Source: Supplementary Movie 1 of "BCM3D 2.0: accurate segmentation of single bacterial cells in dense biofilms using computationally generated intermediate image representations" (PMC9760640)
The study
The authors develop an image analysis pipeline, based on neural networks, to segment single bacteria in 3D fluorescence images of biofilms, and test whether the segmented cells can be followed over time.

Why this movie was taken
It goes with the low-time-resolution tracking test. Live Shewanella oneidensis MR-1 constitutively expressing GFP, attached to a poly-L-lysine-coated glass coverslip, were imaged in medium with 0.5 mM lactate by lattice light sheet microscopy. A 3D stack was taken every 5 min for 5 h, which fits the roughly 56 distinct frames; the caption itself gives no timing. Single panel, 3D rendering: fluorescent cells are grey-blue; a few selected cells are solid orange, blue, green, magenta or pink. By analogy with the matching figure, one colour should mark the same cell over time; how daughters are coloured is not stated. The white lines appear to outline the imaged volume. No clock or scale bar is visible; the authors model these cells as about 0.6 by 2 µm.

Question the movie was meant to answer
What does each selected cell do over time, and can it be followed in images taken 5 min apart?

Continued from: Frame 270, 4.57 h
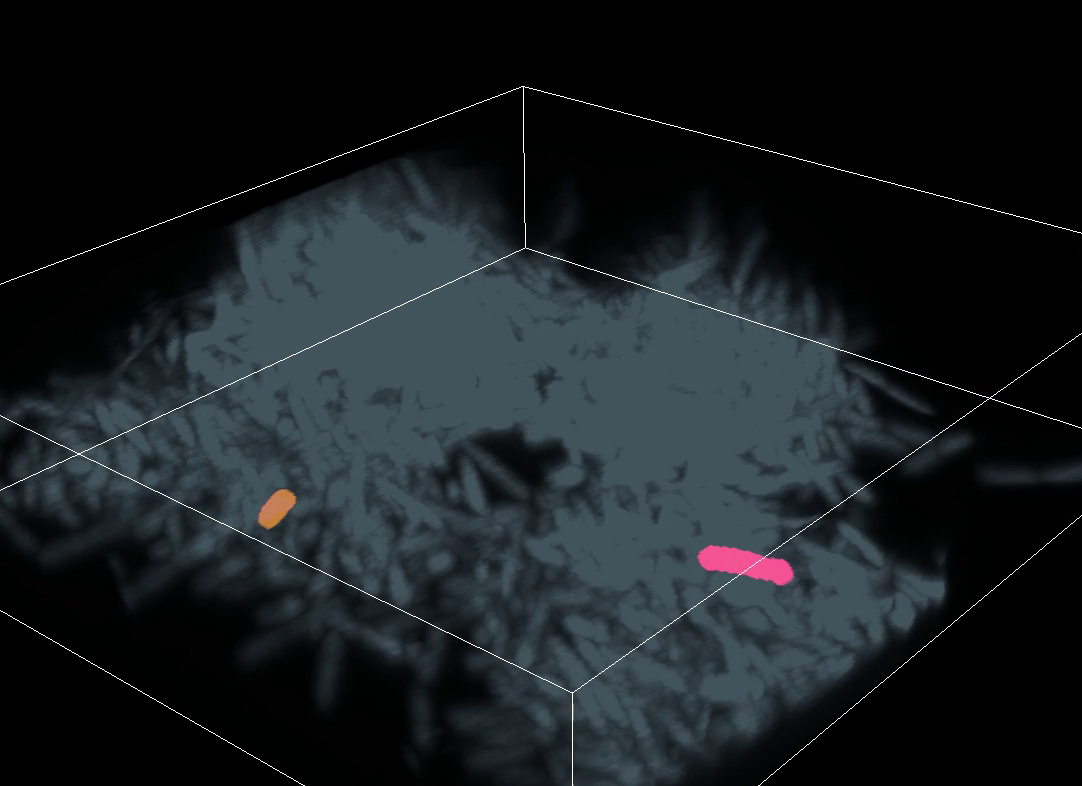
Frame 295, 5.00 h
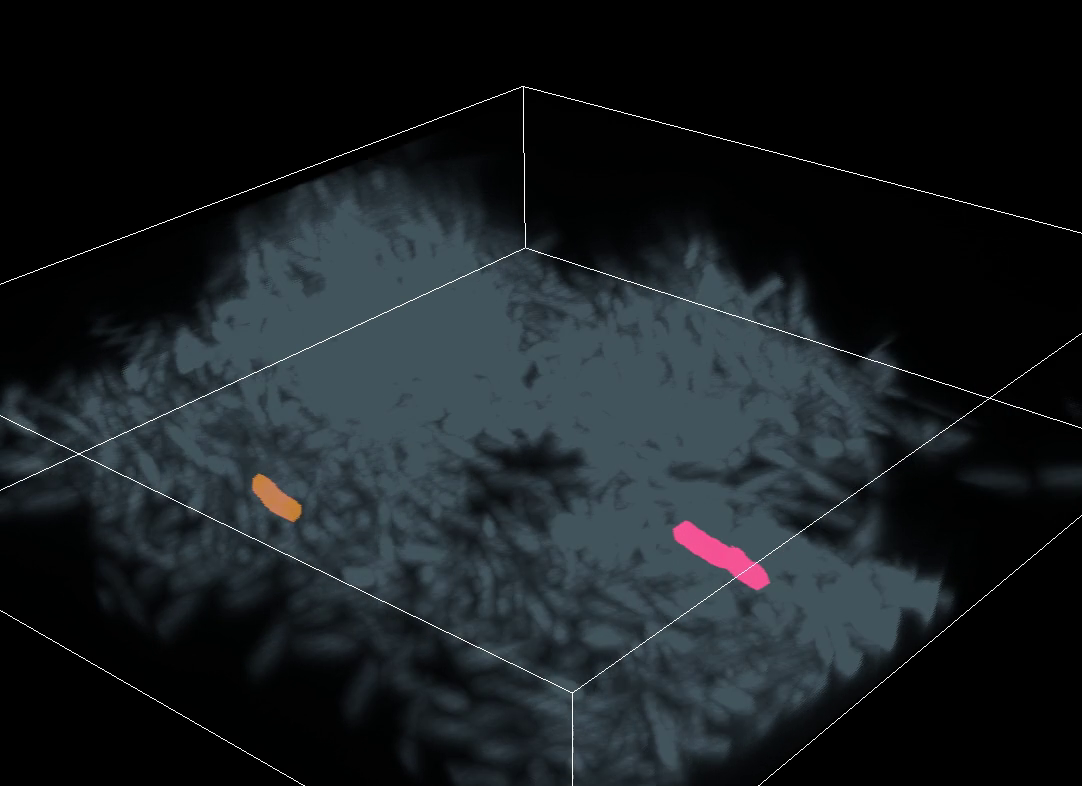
The orange-marked daughter stays single and lengthens, but not by growth alone. At nearly constant angle it gains over a quarter in about 12 minutes, faster than a cycle of about 1.6 h would allow, so part of the gain is probably changed tilt. It then swings sharply, ending a little longer still. Neighbours may have pushed it round, but in such packed ground the mark could also have moved to an adjacent rod. Its failure to return to the earlier full length still fits a division before this interval.

The pink-marked cell turns gradually without dividing and ends at its longest in this interval, with a one-sided step past its middle. This may be early septation or two touching rods outlined as one. About 3 h have passed since its clear division, longer than the estimated cycle, so a missed division or switched mark is likely.

Loose rods cross and leave the central pocket, which first widens and then partly refills as the mat rearranges. Only two of five marks last to the end: 5-min sampling captures growth and some divisions, but lineages become uncertain as cells pack and move.

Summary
Attached *Shewanella* rods grow on lactate, elongate and divide at midcell, turning scattered clusters into a connected mat. At 0.00 h, one dense microcolony and several loose clusters surround open glass. By 1.17 h, the bridge between the microcolony and its neighbour has filled in. By 2.55 h, the gap between clusters has lost about two thirds of the area it had at 0.66 h, although it re-widens at times. By 3.89 h, the mat is nearly continuous around a small pocket, which then widens and shrinks in turn and partly refills by 5.00 h. Growth probably supplies most of the biomass, while arrivals, departures and reorientation reshape it.

Marked cells divide on separate schedules. Probable divisions occur at about 0.56 and 1.82 h (blue), 0.66 and 2.77 h (green), 0.83 and 2.87 h (magenta), 1.07, 2.67 and 4.27 h (orange) and 1.73 h (pink). If the marks are right, the cycle is about 1.3 h for blue, 1.6 h twice running for orange and 2.0 to 2.1 h for magenta and green; in other work, cultures on lactate doubled in about 1.5 h (PMC5981069). Cells also pivot, and the oblique view roughly halves the length of a rod pointing at the viewer, so apparent length often changes without growth.

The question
The movie answers partly. The orange-marked cell grows, probably divides about three times and stays marked to 5.00 h, though a late sharp swing leaves its final identity uncertain. The blue-marked cell gives the cleanest growth record: allowing for its swings, it lengthens fairly steadily from one halving to the next. The pink-marked cell narrows at its middle and halves at about 1.73 h, the clearest marked division, but its later lineage is doubtful. Magenta grows long by 2.55 h and halves at 2.87 h. The blue mark is gone at about 2.87 h, green at 3.33 h and magenta at 4.37 h. So 5-min sampling can follow some cells through growth and division, but the frames cannot distinguish tilt, detachment, switched marks and failed tracking in every case, and sisters of marked cells are not identified.

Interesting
First, the pocket nearly closes and reopens while striped rods appear nearby. Weakly attached, possibly swimming cells may keep it open, though shifting neighbours could do the same. I am moderately sure of the reopening, but not of its cause. Faster imaging of wild-type, flagellum-less and MSHA-pilus mutants would test this.

Second, the magenta-marked cell looked about one and a half times as long as other marked cells before their halvings, and was kinked well before it halved. Septation or daughter separation may have been delayed, but part of its length appeared too fast for growth, so two touching cells could have been outlined as one. My confidence in delayed septation is low. Membrane dye with labelled FtsZ would show whether a septum was present.

Third, marked cells on both sides of the gap shifted the same way shortly before 2.55 h, and rods in the notch beside the magenta- and pink-marked cells became roughly parallel. Growth pressure or shared matrix may link and align them. I am fairly sure the marked cells moved together, but nearby unmarked cells moved less, so whether a linked mass slid is uncertain. Measuring 3D orientation and displacement in matrix mutants, and after halting growth, would separate these forces.

